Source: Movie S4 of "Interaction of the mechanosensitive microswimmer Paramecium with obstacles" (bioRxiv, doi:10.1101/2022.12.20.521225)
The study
The authors film freely swimming Paramecium tetraurelia, a ciliated single-celled organism, in shallow PDMS pools with cylindrical pillars, track the cells automatically, and examine how they interact with the obstacles.

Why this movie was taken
It is one example of a single cell near pillars, chosen to illustrate one kind of interaction in a random pillar lattice (surface fraction 0.083). The cell is presumably wild-type stock 51; the movie legend does not name the strain. Dark-field imaging from above under red light (625 nm), no fluorescent marker: pillar edges and cells appear bright on a dark background. The magenta outline and line are not explained in the legend; they probably show the ellipse fitted to the cell and its tracked path. Recorded at 50 frames per second (20 ms apart), played 2 times slower than real time; the printed clock runs from 0.00 to 1.40 s. No scale bar; pillars are about 285 µm in diameter and the pool is 340 µm deep.

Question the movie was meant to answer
How does the cell move when it is near a pillar, and how is the timing of any change in its movement related to any contact?

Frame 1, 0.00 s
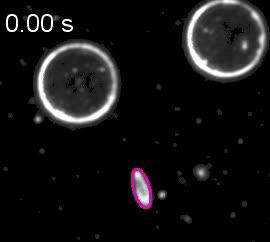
The system is a single *Paramecium tetraurelia*, one excitable cell that senses, decides and swims. Thousands of cilia, too fine to resolve here, normally beat toward the rear and drive the cell forward along a helix. From other work, touch at the front opens depolarizing mechanosensitive channels; if the depolarization is large enough, voltage-gated calcium channels in the cilia open, and the calcium influx reverses the beat. The cell then backs up, reorients and swims off: the avoiding reaction. Touch at the rear instead opens potassium channels, hyperpolarizes the cell and speeds forward swimming.

The pillars test whether a collision triggers this reflex or whether the cell merely slides along or is deflected by steric and hydrodynamic forces. Spontaneous avoiding reactions also occur, so timing relative to contact matters, and 20 ms sampling can time it well.

At 0.00 s the cell is in open fluid, its nearer end roughly 220–250 µm from the closest pillar, more than a body length, so neither pillar is being touched. Its elongated body lies along a line that just grazes the flank of that pillar. One frame cannot show speed, direction or ciliary state, nor securely which end is anterior; forward swimming toward the pillars is only a guess.

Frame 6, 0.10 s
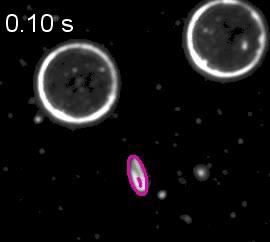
The cell is swimming steadily. It travels nearly along its long axis, about 50 µm in 0.10 s or roughly 500 µm/s, with similar advances throughout and no pause or turn. At this scale viscous drag stops a ciliate almost at once, so this constant speed means the cilia are pushing throughout. The end nearer the pillars leads and is therefore probably the anterior. This is most likely ordinary forward swimming, with the membrane near rest and ciliary calcium low. A short backward swim cannot be strictly excluded, but nothing suggests one.

The front is still about 180 µm from the nearest pillar, so this stretch gives a pre-contact baseline. The observed course clips that pillar's near flank. If speed and heading hold, the cell would reach it obliquely in about 0.4–0.5 s, although helical swimming could shift the course.

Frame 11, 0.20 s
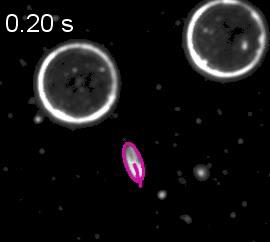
The cell keeps cruising forward in open fluid, and nothing here resembles an avoiding reaction. Its body advances about 50 µm in 0.10 s, or nearly 500 µm/s, with no stall, backing up or sharp turn. That matches its earlier speed, so the cilia are evidently still beating toward the rear. The continued run with the same end leading makes a brief backward swim less likely and strengthens the reading of that end as the anterior.

The body axis tilts only a few degrees toward the nearer pillar, and the path follows it. This is near the limit of what the fitted outline can show. If real, it is probably part of the slow swing of helical swimming, though a weak hydrodynamic effect of the pillar cannot be excluded.

The front is still about 130 µm from the pillar wall, so no contact has occurred. The course still points to an oblique contact on its near flank in about 0.3–0.35 s.

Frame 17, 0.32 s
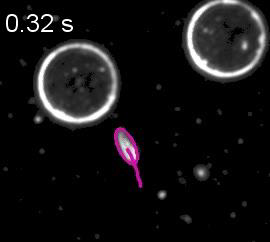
The cell still cruises forward, and its run now tilts further toward the pillar. It covers about 60 µm in 0.12 s, roughly 500 µm/s, matching its baseline, and the small unevenness between successive steps is within fitting noise. The cilia are therefore evidently still beating rearward, with no sign of a calcium-driven reversal.

The slight turn suspected earlier is now better supported: the body axis swings about another 8° toward the pillar, and the path bends with it. A gradual swing without slowing fits part of a helical turn better than an avoiding reaction, though weak hydrodynamic attraction remains possible.

The front is about 80 µm from the wall, still far beyond the reach of its cilia (about 10 µm long in *Paramecium*), so touch cannot yet be the cause. The turn also revises the expected flank hit: on this heading the cell would strike more squarely, about 30° from perpendicular to the wall, near 0.5 s. The anterior would then probably take more of the impact.

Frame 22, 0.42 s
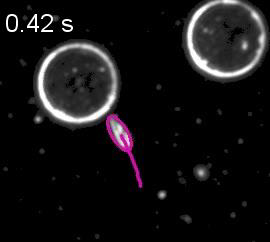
The cell drives its anterior almost onto the pillar at full cruising speed, with no sign of sensing it yet. It advances about 55 µm in 0.10 s, close to 550 µm/s and in line with its baseline, in even steps up to the last. The cilia are therefore still beating rearward, and the fluid squeezed between cell and wall has not measurably slowed the body.

The body axis swings a few more degrees toward the pillar, continuing the gradual bend begun farther away. Helical swimming remains the simplest explanation, although hydrodynamic attraction is now harder to exclude so close to the wall.

The front ends about 20 µm from the bright wall, though glare around the edge blurs the true gap. Its cilia are unresolved and could soon touch. At this pace contact should come near 0.44–0.46 s, sooner than the 0.5 s estimated earlier, and roughly 20° from perpendicular. Any reversal after that would fit a touch-triggered response.

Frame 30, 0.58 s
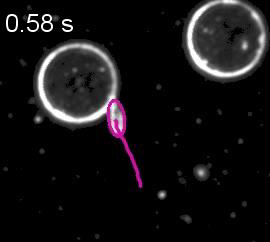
The cell meets the pillar, keeps its anterior against it and starts to slide, with no avoiding reaction so far. Its front reaches the bright edge at about 0.46–0.48 s, as predicted, and then slips along the wall. Forward progress falls at once from over 500 µm/s to roughly 200–300 µm/s but never reverses, so most cilia are evidently still beating rearward.

The body also rotates about 25°, now away from the pillar and opposite to its earlier swing. It goes from about 15–20° from perpendicular to roughly 30° from the wall tangent. The turn starts with contact and is quickest then, nearly 300°/s for the first 60 ms and about half that afterwards. This is expected if the wall blocks the front while thrust continues from behind: a passive torque aligning the cell.

In other work, currents evoked by anterior touch develop within about 20 ms (PMC8208649), so a strong touch should reverse the cilia soon afterwards. About 100–120 ms without backing suggests that the first impact did not set off an immediate reversal. A weak depolarization could still contribute to the slowing and turning, and a late reversal is not excluded.

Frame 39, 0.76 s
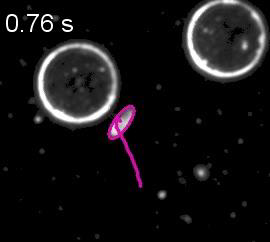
The cell now gives a late avoiding reaction that turns it strongly but backs it up very little. Forward progress stops at about 0.60–0.64 s. From about 0.64 to 0.76 s the anterior swings roughly 35° away from the pillar, at about 300°/s, some three times faster than in the 60 ms just before. Meanwhile the body's centre moves about 25 µm off the wall, mostly sideways and only about 10 µm toward the rear.

Sliding alone should press the flank to the wall and carry the cell on; instead, although nearly parallel to the nearest wall, the cell has a gap of about 50 µm along its side. That implies active ciliary change, probably a modest depolarization letting in enough calcium to reverse only some cilia, or to reverse them out of step along the body. In other work small depolarizations reorient only part of the cilia, and weak reactions swing the anterior without backing (PMC8208649).

The swing begins about 160–180 ms after contact, which is slow for a direct touch response. Fresh touches during sliding may have added up to trigger it, since mechanical stimuli sum in time (PMC8208649), but a coincident spontaneous reaction remains possible.

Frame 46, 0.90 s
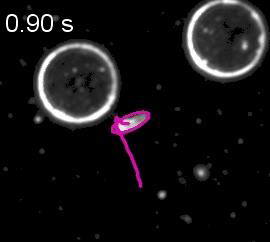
The cell finishes turning in the avoiding reaction and begins to swim forward again, now away from the pillar. Until about 0.86 s the anterior sweeps round while the rear barely moves, the pivoting expected when cilia in different regions are still beating in different directions. By 0.90 s the body has swung about another 30°, more slowly than the roughly 300°/s before.

As the swing slows, the body's centre speeds up from about 200 to 300-400 µm/s, moving increasingly in line with the anterior, and the rear starts to follow. More cilia are therefore probably beating rearward again as the cell pumps calcium out and repolarizes, though neither is visible here.

The heading now differs by nearly 90° from the approach and points outward from the wall. The flank is clear of the pillar, so steric pushing cannot drive this late turn. That supports active ciliary steering, but contact as its trigger remains unproven.

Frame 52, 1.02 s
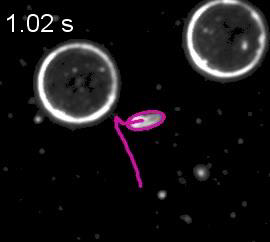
The cell has left the avoiding reaction and is swimming forward in open fluid, so most cilia must be beating rearward in concert again. Its body covers about 50 µm in 0.12 s, roughly 430 µm/s. That is faster than during late turning and close to the pre-contact baseline, with fairly even steps and the same anterior end leading. The path now follows the long axis, and the rear moves along with the front instead of acting as a pivot.

The anterior swings another 10–15° in the same direction, mostly before about 0.96 s. This is probably the last of the ciliary asymmetry fading as calcium falls, though a helical swing could look the same.

The gap to the wall widens from about 60 to 80 µm. The heading now differs by roughly 100° from the approach. From stall to straight swimming, the maneuver took about 0.35 s, consistent with a brief, weak reaction. The recovery does not show whether the touch triggered it.

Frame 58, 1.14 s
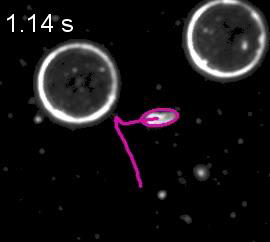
The cell keeps swimming forward in open fluid, with no second avoiding reaction, so most cilia are still beating rearward together. Its body advances about 50 µm in 0.12 s, roughly 440 µm/s, in fairly even steps. This matches the previous interval and is only slightly below the pre-contact speed, so the motor has essentially recovered, and the membrane is probably back near rest.

The body axis still drifts in the same direction, but only by about 5°. This slow residue fits helical swimming at least as well as leftover ciliary asymmetry. A darker strip along one flank becomes clearer, perhaps the oral groove turning into view as the cell rolls, although dark-field contrast alone cannot settle that.

The gap behind the cell grows to about 120 µm, so the pillar no longer plausibly steers it. On this heading it would pass beside the second pillar without touching it. The new course persists after contact, as expected of a completed avoiding reaction, but does not identify its trigger.

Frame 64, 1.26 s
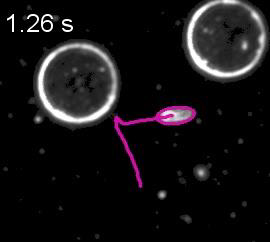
The cell simply keeps swimming, with most cilia evidently still beating rearward in concert. Its body advances about 55–60 µm in 0.12 s, close to 480 µm/s. The steps are even, and the speed is now back within the pre-contact range. The membrane is therefore probably near rest, with little residual calcium in the cilia.

The body axis changes by only a few degrees at most, near the limit of the fit, and the path follows it almost straight. The ciliary asymmetry of the avoiding reaction has thus left no clear trace. The dark strip noted earlier fades near the anterior, which would suit a cell rolling about its long axis as it swims its helix, but this remains tentative.

The first pillar is now about 170 µm behind. On this course the flank would clear the second by roughly 85 µm, far beyond ciliary reach. This steady run confirms recovery but adds nothing about the trigger.

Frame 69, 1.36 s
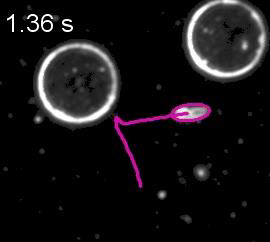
The cell keeps cruising in open fluid, with no new avoiding reaction, so its cilia are evidently still beating rearward in concert. Its body advances about 55 µm in 0.10 s, roughly 550 µm/s in even steps. This is at the upper end of its pre-contact range, so propulsion shows no lasting deficit from the collision. The membrane is therefore probably near rest.

The path leans slightly toward the second pillar, while the body axis changes by no more than a few degrees. The expected flank clearance is now nearer 65 µm than the 85 µm given earlier, still well beyond ciliary reach. A slow helical swing explains this as well as anything.

The first pillar is about 210 µm behind. Over the whole record, slowing followed contact promptly, but the active turn came about 160–180 ms later. That order is compatible with a delayed touch-triggered reaction, yet one example cannot exclude a spontaneous one.

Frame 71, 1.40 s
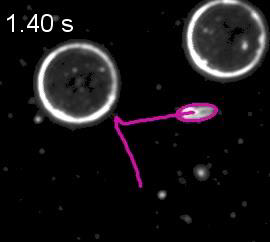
The cell simply continues its forward run, with no second avoiding reaction before the record ends, so most cilia are evidently still beating rearward together. Its body advances about 20–25 µm in 0.04 s, or roughly 500–600 µm/s. Any unevenness between these two steps, like the 1–2° of axis tilt, is within fitting noise.

The cell is now about 230 µm from the first pillar and has not touched the second. The predicted flank clearance is better given as roughly 65–85 µm, since the apparent lean at 1.36 s is not clearly sustained.

The straight run has lasted about 0.4 s at near pre-contact speed, so the excitation was probably brief and fully reversed. The movie therefore shows contact, slowing and sliding, then a delayed active turn and recovery. This order is compatible with touch triggering a late, weak avoiding reaction, but deciding between that and a spontaneous one would require many cells, comparing reaction rates near pillars and in open fluid.

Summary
A *Paramecium* swims with thousands of cilia beating rearward. From other work, front touch depolarizes the membrane, and calcium entering the cilia can reverse their beat. Membrane voltage and calcium were not measured here, and cilia were not resolved.

From 0.00 to about 0.46 s the cell cruised at roughly 500–550 µm/s while curving gently toward the pillar. Its anterior reached the wall at about 0.46–0.48 s. Until about 0.60 s it slid along the wall at 200–300 µm/s while its body rotated about 25–30° toward the tangent, fastest on impact, as expected if thrust continues behind a blocked front. It stalled at 0.60–0.64 s. From 0.64 to about 0.90 s the anterior swung away from the pillar, initially at about 300°/s, and the body's centre left the wall, mostly sideways and only about 10 µm backward. This fits an avoiding reaction with partial or asynchronous ciliary reversal. By about 1.02 s the cell was swimming straight again, roughly 100° off its approach, and it kept near its original speed to 1.40 s.

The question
The movie answers this partly. It clearly shows the order of events: steady approach (0.00–0.46 s), contact, slowing and sliding with passive-looking alignment (0.46–0.60 s), then an active turn from about 0.64 s (plain at 0.76 s) and a new course (1.02–1.40 s). Slowing followed contact almost at once, whereas the active turn began about 160–180 ms later. The authors' legend likewise calls it a delayed obstacle-triggered reaction, with a delay of 0.16 s. The wall can explain the first change but not the later swing, which continued with the flank clear of the pillar.

Touch is the likelier trigger but not proven. Spontaneous reactions at about 0.2 per second, the rate measured in other conditions (PMC9946239), would fall in so short a window only about 3% of the time. However, the clip was selected, and the delay is long compared with touch currents of about 20 ms (PMC8208649).

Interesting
1. The cell turned strongly while hardly backing up. This could mean a graded calcium signal that reversed only some cilia or reversed them at different times. In a model of this cell, small stimuli can also give large turns without backing (PMC9946239). I am fairly sure of the motion, less of the mechanism. High-speed imaging of cilia in a held cell, given graded touches or depolarizations with voltage recorded, would test it.

2. The active turn continued in the same sense as the earlier passive rotation. The wall may bias the escape direction, or the roll position of the oral side may set it by chance, since the cell is reported to turn toward its aboral side (PMC8208649). This is a guess from one event. Tracking oral groove orientation in many collisions would separate the two. So would pawn mutants, which lack working ciliary calcium channels: they should show the passive rotation without backing, though touch can still reverse cilia locally in mutants of this kind (PMC8208649).

3. The path bent toward the pillar before ciliary reach, from about 165 µm away. The body axis swung about 17° in 0.34 s. Helical swimming is the likeliest cause: a spin of about one turn per second, tilted 13° from the body axis (PMC9946239), could swing the axis by up to 26° in half a second. Weak hydrodynamic attraction remains possible. Comparing path curvature near pillars and in open fluid, matched for helix phase, would test this.

